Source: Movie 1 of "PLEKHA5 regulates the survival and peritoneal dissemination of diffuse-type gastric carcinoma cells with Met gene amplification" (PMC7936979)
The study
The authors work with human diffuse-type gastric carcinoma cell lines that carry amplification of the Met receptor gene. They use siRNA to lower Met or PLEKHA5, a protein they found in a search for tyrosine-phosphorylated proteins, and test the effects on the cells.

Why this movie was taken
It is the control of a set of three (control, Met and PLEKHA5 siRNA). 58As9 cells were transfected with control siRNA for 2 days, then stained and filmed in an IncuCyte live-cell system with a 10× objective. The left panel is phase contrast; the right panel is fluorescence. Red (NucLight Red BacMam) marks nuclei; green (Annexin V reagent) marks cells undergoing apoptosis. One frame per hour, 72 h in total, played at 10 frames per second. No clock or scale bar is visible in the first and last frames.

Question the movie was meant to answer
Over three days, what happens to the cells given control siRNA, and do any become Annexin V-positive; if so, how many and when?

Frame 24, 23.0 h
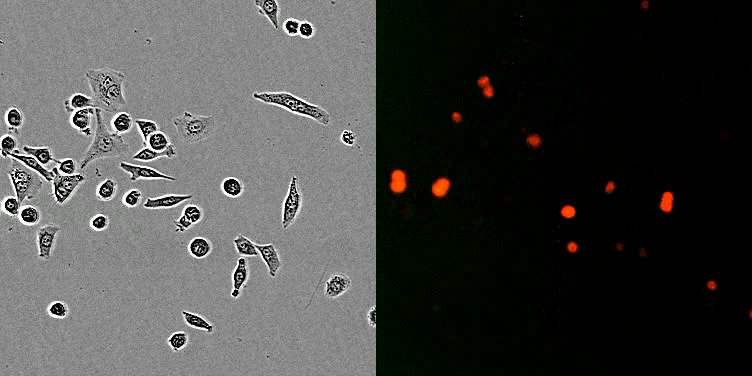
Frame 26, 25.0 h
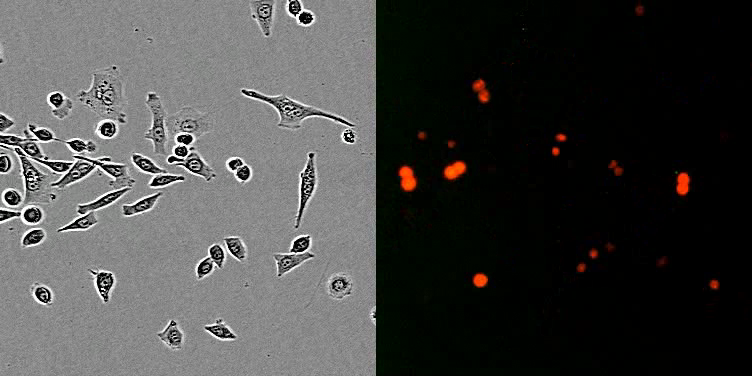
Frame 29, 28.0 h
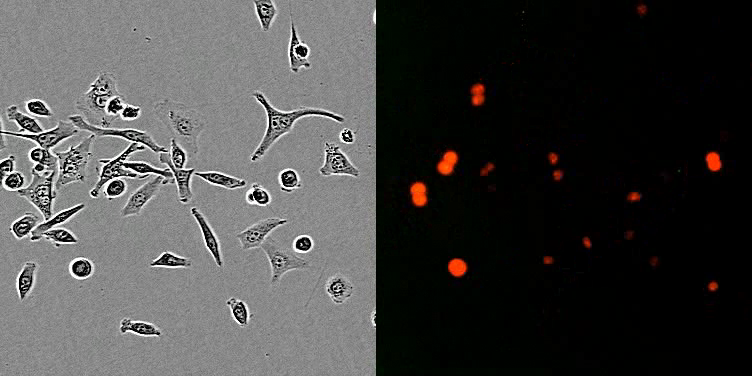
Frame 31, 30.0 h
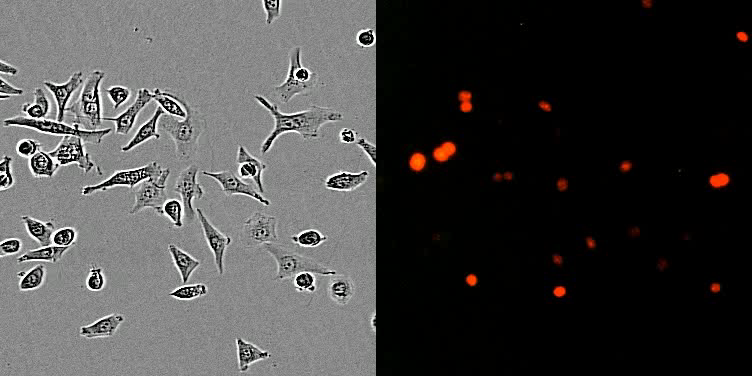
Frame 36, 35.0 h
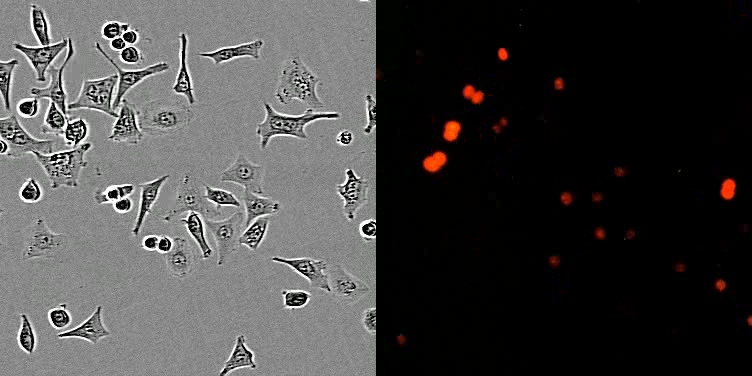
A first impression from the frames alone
A dim binucleate cell seems never to divide again for about 44 h, while bright binucleate cells do. Seen: a weakly labelled cell divides at 23-24 h. Its two nuclei are side by side again by about 28 h and can be followed as one dim pair in nearly every sampled frame to 72 h, with no rounding or signal-filled mitotic disc. Bright binucleate cells, formed by the same kind of failure or inherited, re-entered mitosis after about 20-33 h. Inference: failed cytokinesis may have two outcomes here, arrest or re-entry with abnormal division. The earlier notes stressed only re-entry. In other cells, tetraploid arrest works through p53 or Hippo signalling, which this movie does not test. Reporter strength also differs, so BacMam load or prior ploidy could separate the two outcomes.

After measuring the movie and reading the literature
Re-merged daughter cells: one never divides again
In a control movie of gastric cancer cells, two newborn sister cells about 37 µm apart on a thin thread merged back into one two-nucleus cell, which then went 48 hours without dividing, while two other cells that re-merged after division did divide again.

What cannot be tested comes first: the movie has no membrane, DNA-content, p21 or senescence marker and stops at 72 h, so 'arrest' and its cause stay open. What can be tested is whether the dim cell divided, and it did not.

A weakly labelled cell rounds at 23 h and shows two round daughters at 24 h. At 25 h they sit 30 pixels (about 37 µm) apart, joined by a thin thread. One hour later both nuclei lie in one branched outline, and by 28-30 h a single migrating cell carries both. This looks like late regression of cytokinesis. I checked every hourly frame from 28 to 72 h: two nuclei, a flattening cell, no rounding, no change in number. One link, 27-28 h, includes a large jump, with no other dim pair nearby.

Two other control cells also separated and re-merged. One divided at 17 h, was a single binucleate cell at 18 h, and rounded again at 38 h. The other had daughters joined by a bridge at 20-21 h, was one cell at 22 h, and entered a multipolar mitosis at 52-55 h. With two bright pairs on the left, 4 of 5 followed binucleates re-entered mitosis at 20-34 h and 1 of 5 did not in 48 h. Two more were followed for only 32 h.

Several measurements go against reading this as tetraploid arrest. Most binucleates divided. A flat single-nucleus cell waited at least 33 h before dividing, and others lay flat for the last 24 h. In favour, two ordinary sisters born at the same hour divided after 22 h, so 48 h is long. Label strength remains a rival: in the control all four dividers are brighter than the non-divider. A brighter binucleate under Met siRNA formed at 7 h and did not divide through 72 h while its nuclear area doubled, but Met loss raises the G1 fraction, so it cannot settle the matter.

The source paper uses the movies for apoptosis. Its Fig. 3C prints unmarked doublets. It reports that p53 is inactivated and p21 not induced in this line, which makes the p53 route unlikely. The nearest opened paper shows daughters merging late after chrysotile, then multipolar re-entry. Binucleate cancer cells mostly enter mitosis whatever their p53 status, with a minority that do not; no tetraploidy checkpoint is claimed in a check.

Conclusion: a confirmed observation of one cell and a new example of a known kind. New is only the sequence in 58As9 without a cytokinesis inhibitor. FUCCI or EdU with a membrane label, over many pairs and flat neighbours, would decide on arrest.

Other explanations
1. Track swap or missed mitosis: about 3%. Hourly phase and red show one pair; weakest link f28-f29 (about 48 px jump).
2. Two adjacent mononucleate cells: about 4%. At f31-f40 both nuclei lie inside one outline. No membrane label.
3. Label strength or BacMam load decides fate: about 10-15%. For: within the control, all 4 re-entering pairs are brighter than C, so brightness and fate are fully aligned there (n=5). Against: the movie 2 pair is brighter than C, its thresholded nuclear area doubled (183 to about 357 px), and it did not divide; but Met loss raises G1 in Fig. 3E, so this counter-case is confounded.
4. Ordinary slow or flat quiescence unrelated to ploidy: at least 35%, cannot be excluded, supported by the flat mononucleate cells.
5. p53-dependent arrest: about 3%, because p53 is inactive in the line. Hippo/LATS arrest: untested.
6. Higher prior ploidy of the re-entering cells: possible for the left pairs (twin nuclei from f1); A and B came from single-nucleus mothers of unknown DNA content.
7. Fusion of fully separated sisters rather than regression of a bridge: about 8%; a thread is visible at f26, but hourly frames do not show the merging itself.

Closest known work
Nearest opened: PMC4891019 (passages). Time-lapse of RPE-1 and LC-HK2 lung cancer cells treated with chrysotile; after about 7 h in cytokinesis two daughters approach and fuse into one binucleate cell; multinucleate cells then enter multipolar mitosis, often with re-fusion; RPE-1 had limited capacity to enter M phase. Same: late merging of daughters, then re-entry with multipolar division or little re-entry. Differs: fibre-induced, other cells. Left as new: only that the same sequence is seen without such a treatment in 58As9 (cells had control siRNA, BacMam and Annexin V reagent).
PMC3208627 (opened, passages): cytochalasin-made binucleates entered mitosis in 91% (HCT116), 89% (H1299, p53 null), 86% (HeLa); a minority did not. The 4 of 5 here fits that, so one non-divider is expected.
PMC554097 (opened, passages): concludes no tetraploidy checkpoint; G1 arrest of binucleates depends on how they were made.
PMC5355243 (abstract only): asbestos, binucleate intermediates followed to bipolar or multipolar division.
PMC5729506 (abstract only): time-lapse of gastric cancer lines, on motility.
No paper found on spontaneous cytokinesis regression in 58As9 in the searches made.

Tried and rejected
Track swap or missed mitosis: rejected on hourly views. Dim versus bright as the dividing rule: neither established nor cleanly rejected; control data agree with it (5 of 5 in line), the movie 2 pair does not, but is confounded by Met siRNA. Binucleate daughters of A as further arrested cells: they stay binucleate to f73, but 32-33 h falls within the 30-34 h of other re-entries, so uninformative. Automatic linking breaks often and was used only to find cells to inspect. The automatic list of splits mixes divisions with close neighbours; no failure rate computed. Bright intensities not compared (saturated). The a check follower lost pair A, so A's timing rests on views. The mononucleate cell near (340,286) was verified only from f15 and every third frame.

